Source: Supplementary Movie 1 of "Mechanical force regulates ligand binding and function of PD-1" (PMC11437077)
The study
The authors ask whether the inhibitory receptor PD-1 on T cells works differently when its ligands (PD-L1, PD-L2) are anchored to a surface or free in solution, using single-cell calcium imaging among other methods.

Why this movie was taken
It shows the calcium assay with a control bead. One in vitro activated mouse OT1 T cell, loaded with the calcium dye Fura-2, is held by a micropipette (on the left in the paper's figure). A second pipette holds a BSA-coated bead (no PD-1 ligand) against its side. A third drives a human red blood cell coated with the antigen SIINFEKL:H2-Kb to touch the T cell repeatedly (protocol: 200 cycles, 0.2 s contact each), at 37 °C. Whether soluble PD-1 ligand was in the medium here is not stated. Single panel, pseudocolour of the Fura-2 340/380 ratio; a higher ratio means higher intracellular calcium. The colour scale is not given. The red cell and bead are not dye-loaded. Described as real time; recordings last over 300 s, but frame interval and spatial scale are not given.

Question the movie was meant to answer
Does intracellular calcium in the T cell change during repeated antigen contacts with a control bead attached, and if so when and how?

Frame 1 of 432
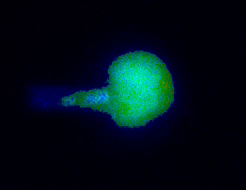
The T cell appears to be at or near its resting calcium level, although without a ratio scale or earlier frames this baseline is provisional. The pipette holds it by suction, drawing a tongue of cytoplasm into its mouth while the rest of the body stays rounded. The Fura-2 ratio is fairly even across the body, slightly higher along the edge facing away from the pipette and lower in part of the tongue. Thin, dim edges give noisy ratios, so I would not read these differences as local calcium signals.

The red cell and bead carry no dye, so neither can be seen, and the frame cannot show whether contacts have begun. When the red cell touches, OT1 receptors, helped by CD8, can bind SIINFEKL:H2-Kb. From other work, Lck and ZAP-70 then signal through LAT to PLCγ1, whose product IP3 releases calcium from the ER; store emptying makes STIM1 open Orai1 channels, sustaining entry from outside. Each touch lasts only 0.2 s, so the cell must probably accumulate signal over many brief encounters. The BSA bead offers no PD-1 ligand, so it controls for the bead's mechanical presence, and the test is whether and when antigen raises calcium.

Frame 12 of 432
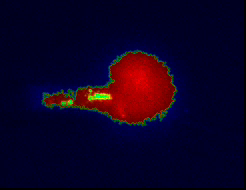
The T cell launches a fast, cell-wide calcium rise. Its ratio holds near its starting level, drifting slightly lower, for ten frames; it then climbs to an intermediate level across the whole body in one frame and reaches the top of the scale in the current one. That intermediate step comes before the background and image border change, so a mismatched 340/380 pair or altered display scaling is an unlikely cause, though clipping hides the true peak.

A rise within two frames, with no visible starting side, fits IP3 emptying the ER while Orai1 entry begins to follow. The low patch in the tongue lags behind the body. The far edge stays relatively higher before and during the rise, which favours thin-edge bias over a local signal.

More of the tongue becomes measurable in faint patches, but its blunt, dimly glowing end hardly moves, so little fresh cytoplasm is being drawn in. No sign of the red cell's contacts can be made out yet, so antigen, handling and spontaneous activity all remain possible triggers.

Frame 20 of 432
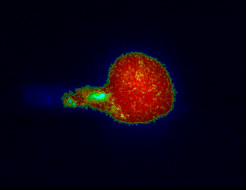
The T cell's calcium stays high after the jump, then starts to fall: the Fura-2 ratio first drops around the already lower patch in the tongue and at the neck, and lower-ratio pixels then scatter across the body. This gradual decline, not an immediate return, makes a mismatched image pair unlikely and favours a real, cell-wide calcium transient.

Clearance now probably outpaces supply, with PMCA pumps exporting calcium, SERCA refilling the ER and mitochondria taking some up. Orai1 entry may be weak, or not yet sustained. The tongue's earlier change need not mean faster local clearance; it started lower, and the body's ratio may have been clipped at the top of the scale, hiding the start of its decline. The far tongue drops out of the ratio while a faint glow remains in the pipette, so it has probably become too dim to measure rather than retracted.

The trigger remains open: antigen, handling and spontaneous activity could each produce one pulse.

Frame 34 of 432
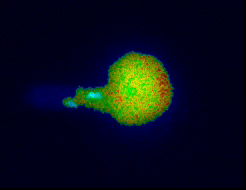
The T cell is now clearing the calcium it gained in the jump: the Fura-2 ratio across the body falls to an intermediate level, first through the upper and central body and then nearly everywhere. Most of the drop comes early, with a slower decline afterwards. That shape suits PMCA and SERCA pumping, which slows as calcium falls, and strengthens the case for a real transient. Dye bleaching is an unlikely cause, because the ratio largely corrects for it.

So far, no high plateau holds. Any Orai1 entry is therefore probably too weak to match clearance, though it may be slowing the later fall. The edge facing away from the pipette stays higher, as in the first frame; calcium usually evens out across such a small cell within seconds, so thin-edge bias or slight motion between exposures is likelier than local entry. The tongue's persistently low patch may be dye trapped in organelles.

The red cell probably shows itself now as a shadow: a faint patch of light beside the far margin, about half as wide as the T cell, dims and returns roughly every four frames. If so, antigen contacts are under way while calcium falls.

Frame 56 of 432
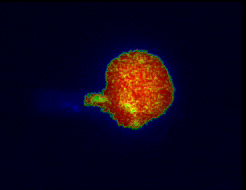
The T cell's calcium climbs again, in two steps. After its earlier fall, the Fura-2 ratio holds at an intermediate level, rises over about five frames, slips back slightly for two or three, and then jumps to a high level nearly everywhere. The slip suggests two bursts of supply rather than one smooth upstroke: IP3 may release ER calcium twice, with Orai1 entry adding to it. My earlier inference that Orai1 entry was too weak was premature, since supply now outpaces clearance.

The red cell's faint shadow keeps coming and going beside the far margin about every 3.8 frames, so this second rise starts during regular antigen contacts. That makes a lone handling pulse less likely and renewed antigen signalling plausible, but an oscillating cell could do the same.

The tongue's blunt end draws back modestly, from about one body diameter to nearer 0.9, while its measurable part flickers. Calcium-driven actomyosin contraction or eased suction could do this, although the withdrawal starts before calcium rises. A low-ratio spot also appears in the body near the neck, then becomes more diffuse; it may be dye-filled organelles shifting out of the tongue.

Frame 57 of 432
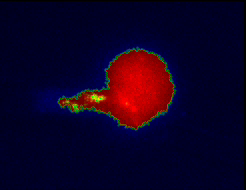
The T cell's Fura-2 ratio steps up again in a single frame, completing the second rise. The body loses its mix of intermediate and high values and becomes almost uniformly high, probably at the top of the scale, so its true peak is hidden. ER release plus Orai1 entry could carry calcium this high throughout a small cell. The background and image border change at the same moment, as at the first jump, so an acquisition or display change may exaggerate the step, but the climb had already begun.

More of the tongue becomes measurable at once, while its blunt, glowing end hardly moves. The flickering of the measurable part was therefore probably dim cytoplasm crossing the measurement threshold; only the small withdrawal of the glow itself was real movement. Low-ratio patches persist in the tongue, still consistent with dye trapped in organelles, while the body's spot nearly merges with the surrounding cytosol. A sustained high ratio would favour continued calcium entry; a single frame cannot show which contact, if any, triggered the step.

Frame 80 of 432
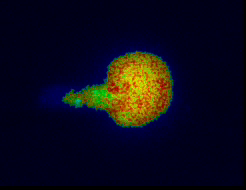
The T cell holds its second calcium rise for a while, then clears it. The Fura-2 ratio stays high across the body for a dozen or so frames, begins to speckle downward, and drops quickly to a mostly intermediate level by the current frame. While it stays high, calcium supply, probably mostly Orai1 entry, presumably matches export, although clipping could hide an earlier decline. PMCA and SERCA then outpace supply. Channel inactivation by calcium, or fading IP3 signalling, could explain the weakened supply, because the red cell's shadow keeps its regular beat throughout: calcium falls without any pause in contacts.

The tongue moves as well. Its blunt end pushes farther into the pipette at first, to slightly more than one body diameter, then withdraws by about a fifth of its length as calcium starts to fall. Advance at high calcium argues against simple calcium-driven contraction, though a delayed contraction or changing suction could explain the reversal.

Low-ratio patches enlarge in the tongue and reappear at the neck and body margin before the body falls. A dye-rich streak near the neck breaks up meanwhile, supporting dye-filled organelles that respond less to cytosolic calcium.

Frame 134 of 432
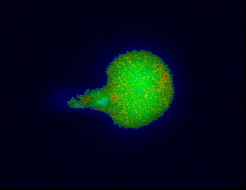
The T cell clears most, but not all, of its second calcium rise. The Fura-2 ratio falls quickly across the body during the first part of the interval, then settles at an intermediate level still clearly above where the recording began. A small, slow upward swell, about 27 to 33 frames into the interval, interrupts this stretch and subsides without becoming a full rise. Some Orai1 entry probably continues, so export and supply balance above rest; closing of the channels, as STIM1 senses a refilling ER, seems incomplete.

The red cell's shadow keeps beating beside the far margin, so this quieter stretch is not a pause in contacts. Touches alone do not guarantee a large response; too few receptors may bind each time, or signalling may be damped for a while. A regular oscillation is also unlikely, since the two rises came about 45 frames apart and 77 frames now pass without another.

The tongue's end finishes withdrawing early, to about 0.7 of a body diameter, then holds. The low patch falls along with the body, so it probably mixes responsive cytosol with trapped dye. The far edge stays higher, favouring edge bias over local entry.

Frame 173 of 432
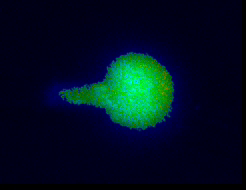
The T cell's calcium falls again, back toward but not quite to its starting level. The Fura-2 ratio stays near its earlier level at first, then slides down over roughly 20 frames, most clearly through the central body, before levelling off. Residual Orai1 entry had probably been propping calcium up; as that entry closes, pumping can win again. In human T cells PMCA activity is adjusted with a delay after a calcium rise (work cited in PMC8175910), which could help drive so slow a fall. Uneven dye loss or background drift between wavelengths might mimic part of it.

The red cell's shadow still comes and goes at the same pace, though more faintly, so the cell lowers its calcium despite continuing contacts. No third rise appears.

The tongue's end creeps forward and then slips part of the way back, with no calcium rise to accompany it. The low patch in the tongue hardly changes, and the body falls to meet it until the patch blends in, which again suggests trapped dye that responds weakly. The far edge stays relatively higher, as bias would predict.

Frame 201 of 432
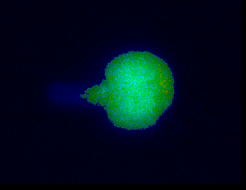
The T cell stays at its lower calcium level, with the Fura-2 ratio rising very slightly at first, then easing back. Pumping and leak are probably near balance, with Orai1 mostly closed. The red cell's shadow keeps its regular beat beside the far margin, yet no third rise appears, so continuing antigen contacts evoke no clear calcium response here.

The main change is in shape. The measurable tongue shortens abruptly within two or three frames in the first half of the interval, as the body shifts slightly toward the far side, and the body becomes smoother-edged. A faint, blunt glow still fills the pipette and its end moves back only a little, so the tongue has probably thinned or left focus; full retraction is less likely. Calcium is low throughout, which argues against calcium-driven contraction and favours a change in suction, position or focus.

The far margin bulges on one side at first, then draws in and flattens. A faint ring, in line with the faint walls of a second pipette, lies against the flattening side. It is probably the BSA bead, pressing steadily where a 0.2 s red-cell touch could not.

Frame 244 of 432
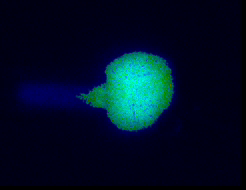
The T cell is being drawn farther into the pipette while its calcium keeps edging down. The faint glow there is blunt-ended and about as wide as the neck, and its front advances steadily, faster toward the end. It is therefore probably the real aspirated tongue, dim because it is out of focus, which corrects my idea that it had thinned. The body barely shrinks, so little volume may be moving, or the faint front may exaggerate it. T cells keep spare membrane in folds and microvilli, which can feed such a projection as the cortex slowly yields to suction. Stronger suction is the main alternative.

The Fura-2 ratio slips lower across the body, with more very low pixels centrally, so the last level was not the floor either. Pumping may still slightly exceed leak, although background or dye drift could mimic so slow a fall. There is no third calcium rise, and the visible stretching evidently triggers none.

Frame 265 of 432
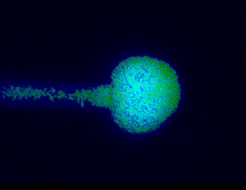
The T cell keeps flowing into the pipette while its calcium stays low. The front of the faint tongue advances steadily until it leaves the field, making the tongue at least about 1.4 body diameters long. This supports the last note: the glow was dye-filled cytoplasm, not an empty pipette. Activated T cells flow into pipettes like a viscous drop with a tense cortex (PMC10225623), which fits this steady creep.

In the current frame alone, the Fura-2 ratio becomes measurable along a thin, patchy strand to the edge of view, just as the whole cell shifts away from the pipette. A brief change in focus or position probably restored its signal, rather than a sudden surge of cytoplasm. The body's slightly rounder outline and softer far margin appear in that same frame, so I would not read them as cortical relaxation.

Very low ratios become more common across the body, a slight further decline that fits pumping still edging past leak, or dye drift. The tongue's low ratio likewise shows no calcium signal there. The red cell's shadow beats on, so neither continued stretching nor repeated contacts trigger a third rise here.

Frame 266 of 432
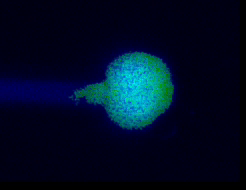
The T cell stays at low calcium, and little about its physiology changes in this single-frame step. The Fura-2 ratio across the body differs by no more than the usual flicker, so pumping and leak still look close to balanced, and no third rise begins.

The measurable strand vanishes from the pipette while a broad, faint glow stays along its length. Cytoplasm could hardly retract that far and leave the glow behind, so the tongue is probably still aspirated and has only dropped below the signal needed for a ratio. The cell and image border shift together, which favours a brief change in focus or alignment over a mechanical response.

The far margin regains its flattened side at once, confirming that the rounder outline was momentary. The faint ring that is probably the bead still lies against the flattened side, where steady pressure would keep the cortex indented.

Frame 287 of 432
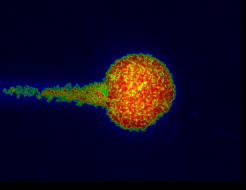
The T cell launches a third calcium rise, so the long quiet spell was not a lasting loss of responsiveness. Within three frames the Fura-2 ratio climbs from its floor to a high level across body and measurable tongue, and it peaks a few frames later. That speed, with no visible starting side, fits IP3 emptying refilled ER stores, with Orai1 entry probably following.

The body's ratio then eases for about a dozen frames but stays well above the floor, suggesting that continuing entry nearly matches PMCA and SERCA clearance. It turns up again in the current frame. This could be renewed release, but the faint strand becomes measurable and the image border shifts at the same time, so its size is uncertain. A similar shift earlier did not raise the ratio.

The red cell's shadow beats at the same pace before and during this rise, so no restart of contacts set it off. Widely spaced rises under regular touching suit chance receptor engagement crossing a threshold. Accumulated stretch remains possible, since the tongue is at its longest, and T cells can also fire spontaneously without antigen (PMC5747518).

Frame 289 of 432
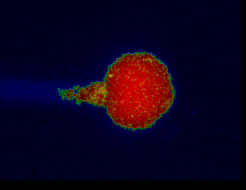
The T cell drives its calcium up again before the third rise has cleared, so the upturn I hesitated over now looks real. Within one frame the Fura-2 ratio goes from a mix of intermediate and high values to almost uniformly high across the body, and it holds there in the next frame. The measurable strand shortens and the image border shifts back, yet the ratio stays up, so focus or alignment is an unlikely cause, though either may sharpen the step.

Renewed IP3-driven release could explain the speed. Because the ER had probably not fully refilled, Orai1 entry may contribute more than in a rise from rest; in Jurkat T cells, oscillating store-operated entry directly fuels much of each calcium swing (PMC10641176). Clipping could hide the true peak.

The tongue rises too but stays below the body. The broad glow remains in the pipette, so the tongue probably has not retracted. With the red cell touching at an unchanged pace, stronger antigen signalling would have to come from more or longer-lived bonds per touch, not from more touches.

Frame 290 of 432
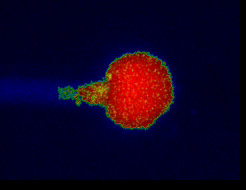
The T cell holds its calcium high for another frame, so the renewed rise is not a one-frame spike. The Fura-2 ratio stays almost uniformly high across the body, with scattered lower values no more than usual flicker. The image border shifts again without lowering the ratio, further weakening alignment as the cause. Orai1 entry, perhaps with remaining ER release, is probably now matching PMCA and SERCA clearance, but one frame cannot show a plateau, and clipping would hide a small rise or fall.

The body's centre looks slightly brighter at much the same ratio, which probably reflects more dye signal through the thickest part of the cell rather than more calcium there. The small low spot at the margin by the neck and the mixed ratio in the tongue persist, as organelle-trapped dye would predict. The tongue's far end reads lower, but it is too dim to indicate local clearance. One frame cannot tie this plateau to a particular touch.

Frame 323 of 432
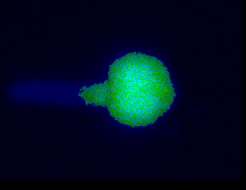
The T cell clears its renewed calcium rise without sustaining a plateau, so any balance between Orai1 entry and export suggested last time was brief. The Fura-2 ratio slips within a few frames, falls steadily through intermediate values and is close to its starting level, still dropping slowly, now. This smooth, cell-wide decline fits PMCA and SERCA overtaking a shrinking supply, as IP3 signalling fades or calcium inactivates Orai1. The far edge again stays higher, consistent with edge bias. The red cell's shadow keeps beating beside that edge, so continuing contacts are not holding calcium up.

The aspirated tongue now appears to retract: the faint glow's blunt end comes back into view partway through the fall and creeps toward the body, farther than the cell itself shifts. The tongue also withdrew while the second rise cleared, so a delayed, calcium-driven actomyosin contraction is plausible again. Eased suction could do the same, and dimming of the glow may exaggerate the movement.

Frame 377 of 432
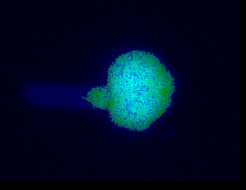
The T cell keeps clearing calcium from its third rise and ends near the low level it held before, but not smoothly. The Fura-2 ratio first lingers, then slips lower; past the middle of the interval it swells slightly across the body for roughly 15 frames before falling back. The overall decline suits PMCA and SERCA pumping as calcium approaches a balance with leak, while Orai1 closes as stores refill. The small swell is probably a weak pulse of release or entry, well short of a fourth full rise. The red cell's shadow beats on throughout, so most touches here evoke no clear response.

The tongue continues to withdraw: the blunt front of the glow creeps toward a nearly stationary neck until the tongue is about one body diameter long, and the body becomes slightly taller, as expected if some cytoplasm is returning. Because withdrawal persists at low calcium, ongoing calcium-driven contraction is now less likely than I suggested; eased suction, or slow cortical recoil outlasting the signal, fits better. The far margin's flattened side remains, and the faint curved outline against it, at the end of the second pipette, is probably the bead.

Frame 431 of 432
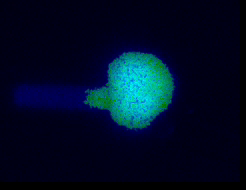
The T cell fires two more calcium rises and clears both before the recording ends. The first is small: the Fura-2 ratio steps up across the body and tongue within two frames, then decays over about 15, the same fast-up, slow-down shape as the larger transients. The second, a fourth clear rise, climbs well above the low level within about four frames, then falls back over about 20 and is nearly flat at the end. Its peak is below the near-uniform high of earlier rises, suggesting smaller ER release, weaker Orai1 entry or both, with PMCA and SERCA soon prevailing.

The red cell's shadow keeps its beat, so the cell still responds, in irregular pulses of unequal size, to regular touching. With a control bead attached, intermittent antigen signalling fits, but spontaneous activity remains possible.

The tongue reverses its withdrawal: its faint front begins advancing about ten frames before the larger rise, continues through it and ends farther in, despite a slight late retreat, while the body becomes slightly shorter. This further weakens my idea of calcium-driven contraction; small suction changes or slow cortical yielding are likelier. The far margin's flattening persists.

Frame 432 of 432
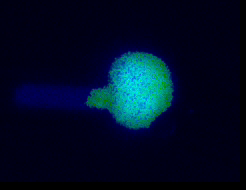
The T cell ends the recording at low calcium, with no new rise beginning: in this last frame the Fura-2 ratio differs only by flicker, so export and leak are probably close to balance. The slight changes in outline and in the front of the glow are too small to call movement.

The tongue now reads higher than the central body, although it read lower when calcium was high. Organelle-trapped dye could dampen its response this way, but so could background light in a thin, dim region, so I leaned too heavily on organelles.

Over the whole movie, this cell raised calcium clearly four times, with one smaller pulse, at irregular intervals, and cleared it each time. Repeated ER release with brief Orai1 entry fits sporadic antigen triggering, and the attached control bead did not abolish these responses. The red cell's shadow beat regularly from soon after the first rise to the end, through active and quiet stretches alike. Regular touching therefore does not set the timing by itself, and the movie alone cannot tie any rise to a particular antigen bond, nor show what PD-1 ligand would change.

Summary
A T cell raises calcium when receptor signalling makes PLCγ1 produce IP3. IP3 empties the ER, STIM1 then opens Orai1 channels, and PMCA and SERCA pumps clear the calcium. That scheme comes from other work; the movie shows only its net result, the Fura-2 ratio. No frame interval is given, so times are frame numbers.

The cell began fairly low, rose to the top of the scale within two frames (11–12) and was falling by frame 20. A second rise climbed in two steps (48–57), stayed high for about a dozen frames, then fell to a level still above the start (by about 95) and approached the starting level only after a second decline (about 145–165). A third rise began at 268, peaked near 273, and was renewed at 287–289 before it had cleared; it was nearly gone by 323. A small pulse at 381 and a weaker fourth rise at 403–406 followed, both cleared by the end. All were cell-wide, with no visible starting side. The aspirated tongue withdrew, advanced, withdrew and advanced again, with no fixed relation to calcium, probably through suction and slow cortical yielding.

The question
Largely answered for this one cell. Calcium does change during repeated contacts with a control bead attached: four clear transients and one smaller pulse, fast up and slow down, at irregular intervals and without a lasting plateau (high at 12, 57, 273 and 289; lower peak at 406; low at 266 and 432). The bead, probably the faint ring against the flattened far margin (clear from about 200), did not prevent responses.

The red cell is undyed, but a red-cell-sized shadow beside the far margin dims and returns about every 3.8 frames. The true contact rate could be higher, because the frames only sample it. The beat is detectable from soon after frame 12 to the end, including the long quiet period (about 60–267); it cannot be made out in frames 1–11. Contacts therefore continued through silence, so rises did not simply follow the presence of touching. No frame shows which touch formed an antigen bond, and there is no antigen-free control, so antigen as the cause fits but is not shown. Display clipping and the missing ratio scale hide true peaks. One cell with no PD-1 ligand bead cannot show what PD-1 does; in other work PD-1 engagement reduces TCR–CD8 bond formation and calcium signalling (PMC8115078).

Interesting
1. Regular touching gave irregular calcium: about 200 quiet frames separated the second and third rises, and the third was renewed before clearing (287–289). Bonds may add up to a threshold, or release may recur spontaneously, as T cells can do without antigen (PMC5747518). I am confident of the timing and of the shadow's beat, unsure of the cause. Log each bond's lifetime alongside calcium, with null-peptide red cells as control.

2. The cell settled slightly below its starting ratio (frame 1 versus 266 and 432), but it was already drifting down before the first rise (frames 9–10). It may have started partly activated by handling, or PMCA may stay boosted after a rise; dye or background drift could mimic this. Confidence is low. Record untouched cells equally long, calibrate with ionomycin and EGTA, and inhibit PMCA.

3. A low-ratio patch in the tongue lagged the body at high calcium (frames 11 and 57) but blended in at low calcium (by 173). Organelle-trapped dye is possible, but background in a thin region could also do it. Confidence is low. Permeabilise the plasma membrane with digitonin to see whether dye remains, and co-label organelles.

